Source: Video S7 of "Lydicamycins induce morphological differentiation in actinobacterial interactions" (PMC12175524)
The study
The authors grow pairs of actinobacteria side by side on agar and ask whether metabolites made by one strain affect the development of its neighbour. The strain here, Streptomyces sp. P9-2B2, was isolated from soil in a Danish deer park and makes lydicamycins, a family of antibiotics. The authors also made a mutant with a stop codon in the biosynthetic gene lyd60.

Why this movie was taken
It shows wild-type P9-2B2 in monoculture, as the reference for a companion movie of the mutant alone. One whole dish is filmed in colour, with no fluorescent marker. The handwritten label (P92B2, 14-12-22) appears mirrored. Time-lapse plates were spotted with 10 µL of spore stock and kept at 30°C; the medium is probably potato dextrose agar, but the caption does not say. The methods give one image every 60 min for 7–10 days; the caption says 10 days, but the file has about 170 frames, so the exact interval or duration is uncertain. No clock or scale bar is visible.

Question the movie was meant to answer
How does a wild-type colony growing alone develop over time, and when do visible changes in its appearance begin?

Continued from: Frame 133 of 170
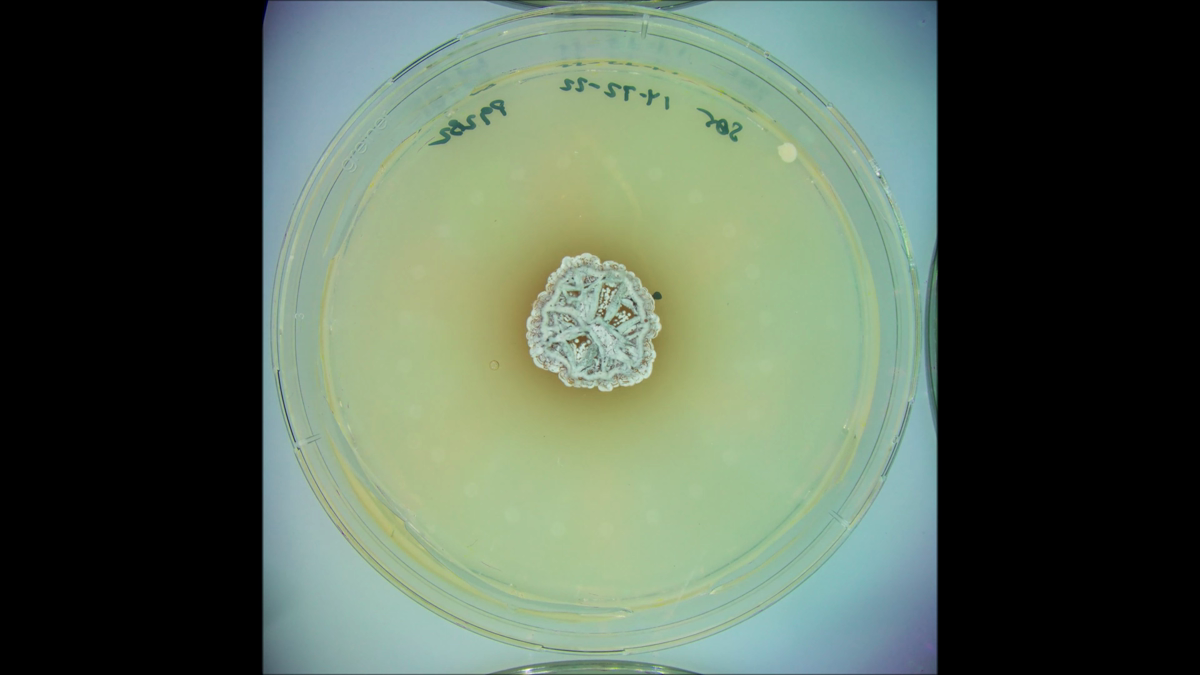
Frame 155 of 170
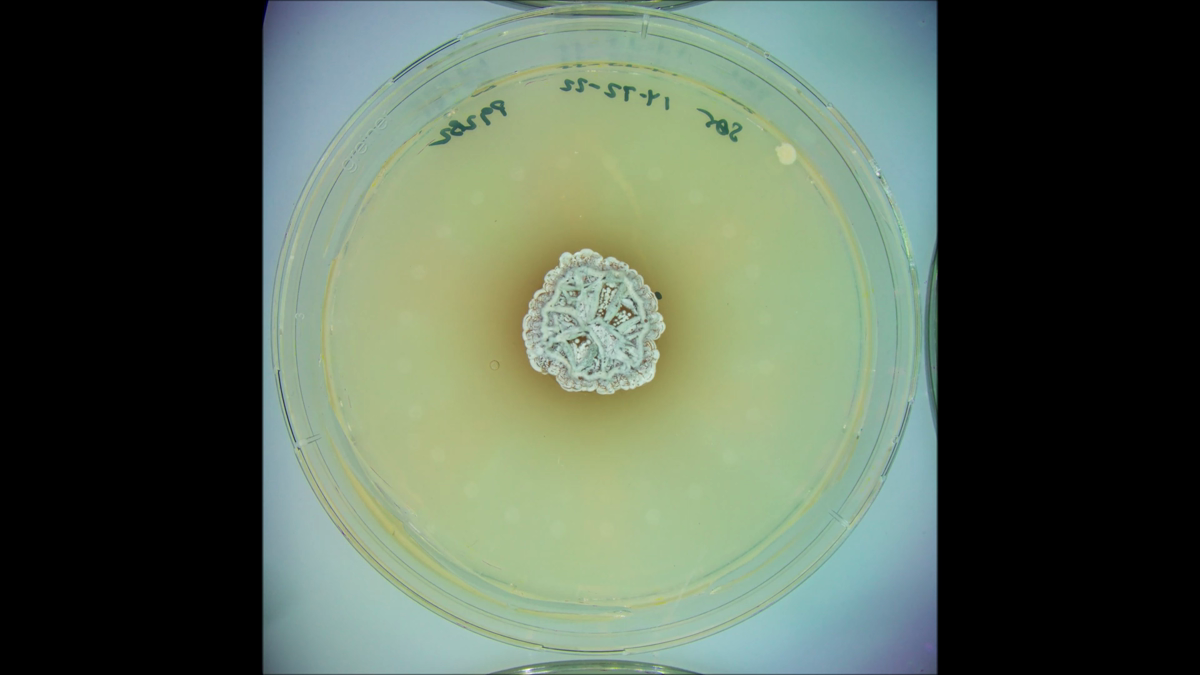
The colony remains in steady, margin-driven growth, with no sign of a new developmental switch. It widens from about 18.5 to nearly 20 mm, or just under 0.03 mm of radius per frame, close to the previous interval, while the interior pattern does not stretch. This suggests that only a narrow outer zone of hyphae drives expansion, and that neither nutrient shortage nor its own products are yet clearly slowing it. Existing lobes advance together and the indentation in one side persists, so edge shape is inherited from the sectors behind it.

The older white ridge stays put while the band outside it broadens, with pale lobes leading and brown-grey specks following. This supports a repeating age sequence from margin inward; exudate and local loss of aerial hyphae remain indistinguishable.

Wound regrowth now levels off: the torn flaps stop brightening by about frame 145, and the white patches on the hole floors gain only a few per cent, leaving brown ground uncovered in places. Local nutrients may be exhausted there, or the mycelium may have finished its development. The halo keeps darkening and spreading at an unchanged pace, consistent with continued release or diffusion. The separate pale colony near the dish edge enlarges slightly.

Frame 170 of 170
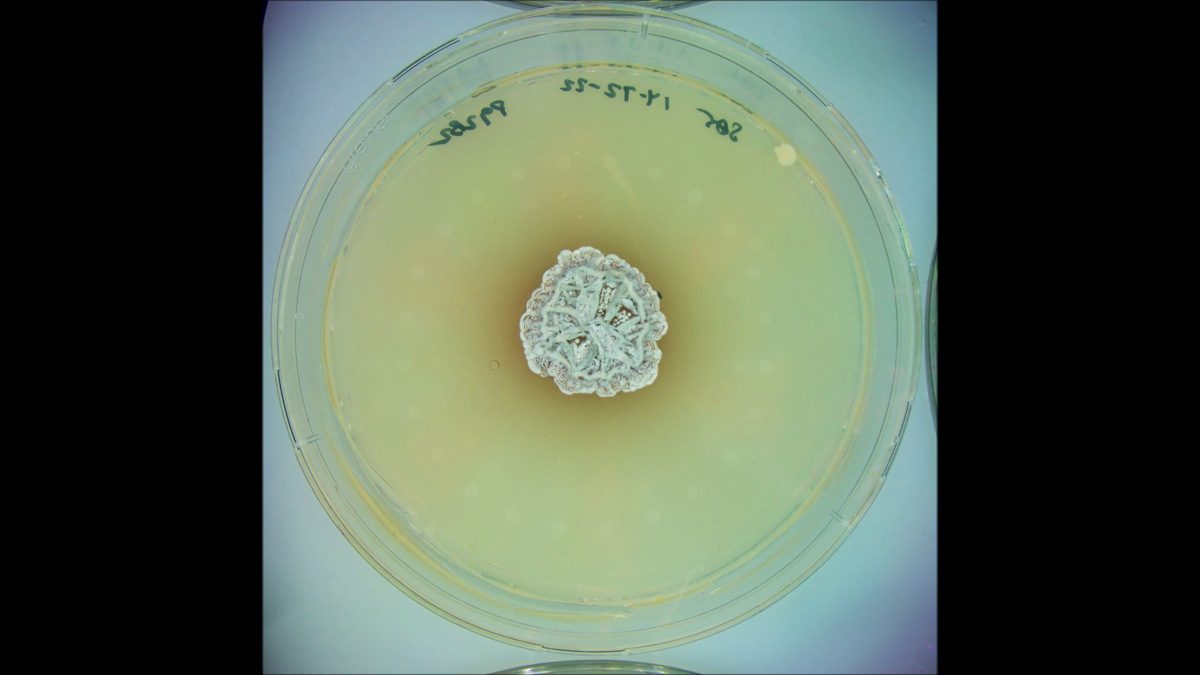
The colony ends the movie still growing at its edge: it widens from about 20 to 20.7 mm, again near 0.025 mm of radius per frame, with no sign of stopping. The newest lobes carry fine arcs parallel to the margin, clearest beside the persistent indentation, so aerial growth or exudation may vary rhythmically as the edge advances. An internal rhythm or small changes in humidity or temperature could cause this.

The older ridge, torn flaps and patchy hole floors stay fixed. The agar around the colony keeps darkening, at about the same pace as over the previous frames, so the product is still spreading and probably still being released.

As a wild-type baseline, rapid spreading starts after frame 8, aerial bloom appears at frame 25, and the halo begins at about the time of the bloom and strengthens to the end. At hourly images, the bloom comes about a day into filming; if the file spans 10 days, nearer a day and a half. Greyness suggests sporulation but does not establish it, and lydicamycin's role needs the mutant comparison.

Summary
P9-2B2 grows as a cohesive mat of branching hyphae that raises aerial hyphae, releases a diffusible yellow-brown product and keeps extending at its edge. Times below count from the first frame, assuming hourly images; multiply by about 1.4 if the file spans 10 days. Frames 2–4, 108–110 and 112–113 are repeats, so times may be several hours too long. Sizes assume a 9 cm dish.

A bare tan disc about 7 mm wide, probably the dried inoculum, stays unchanged to frame 8. It then stretches as a whole sheet to 12 mm by frame 16 (7–15 h) and cracks radially from frame 12. White bloom, almost certainly aerial hyphae, appears at frame 25 (24 h) and reaches the rim by frame 34 (33 h). The halo begins at about the time of the bloom, is clear by frame 45 (44 h) and darkens steadily to the end. The mat tears abruptly at frame 56 (55 h) and again from frame 57. Exposed flaps turn grey-white hole by hole between about frames 74 and 145, while patchy growth covers much of the hole floors and levels off by about frame 145 (144 h). The margin advances steadily, reaching 20.7 mm at frame 170 (169 h).

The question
The movie answers this partly. The order of development is clear: still disc, whole-mat spreading after frame 8, cracking by frames 12–16, aerial bloom at frame 25, halo strengthening from then on, rupture at frame 56, then wound regrowth and slow marginal growth to frame 170. The first visible change is therefore spreading, and the first developmental switch is the bloom, about 24 h into filming at hourly images or nearer 34 h over 10 days.

Absolute age is uncertain. Filming probably began soon after spotting, because the mutant and coculture spots show a similar still period, but germination is not visible. One colony gives no measure of variation: in two coculture movies P9-2B2 blooms much later, around frames 52–64, and this spot was visibly denser at the start. The mutant alone whitens only near its margin, from about frame 80, but its spot began much fainter, so lydicamycin is not the only difference. It also forms a halo, so halo colour does not report lydicamycin. Greying suggests sporulation without showing it.

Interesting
1. The early mat spreads by stretching. Its wrinkle pattern enlarges 1.4-fold by frame 12, in step with the rim, and radial cracks follow as the outer mat stretches more than the centre. New holes open in one frame interval at frame 56, without any shift of the dish. Stretching and rupture are secure; their causes (growth throughout the mat, water uptake, drying) are not. Test: track particles on the mat at controlled humidity and inoculum density, on agar of different stiffness.

2. Torn faces pale at different times, the upper hole's from about frame 74 and the lower hole's after frame 94, while hole floors regrow in patches. Buried hyphae probably stay alive and raise aerial hyphae once exposed to air; settled spores could contribute. I am moderately sure. Test: cut mats deliberately, image the faces by electron microscopy, and follow live/dead staining or a fluorescent reporter for a chaplin gene.

3. The late edge advances near 0.025 mm of radius per frame with a fixed interior, leaving fine arcs parallel to the margin. Aerial growth or exudation may alternate rhythmically. Steady growth is fairly secure; a rhythm is speculative. Test: close-up imaging with temperature and humidity logged, comparing arc spacing under constant and cycled conditions.

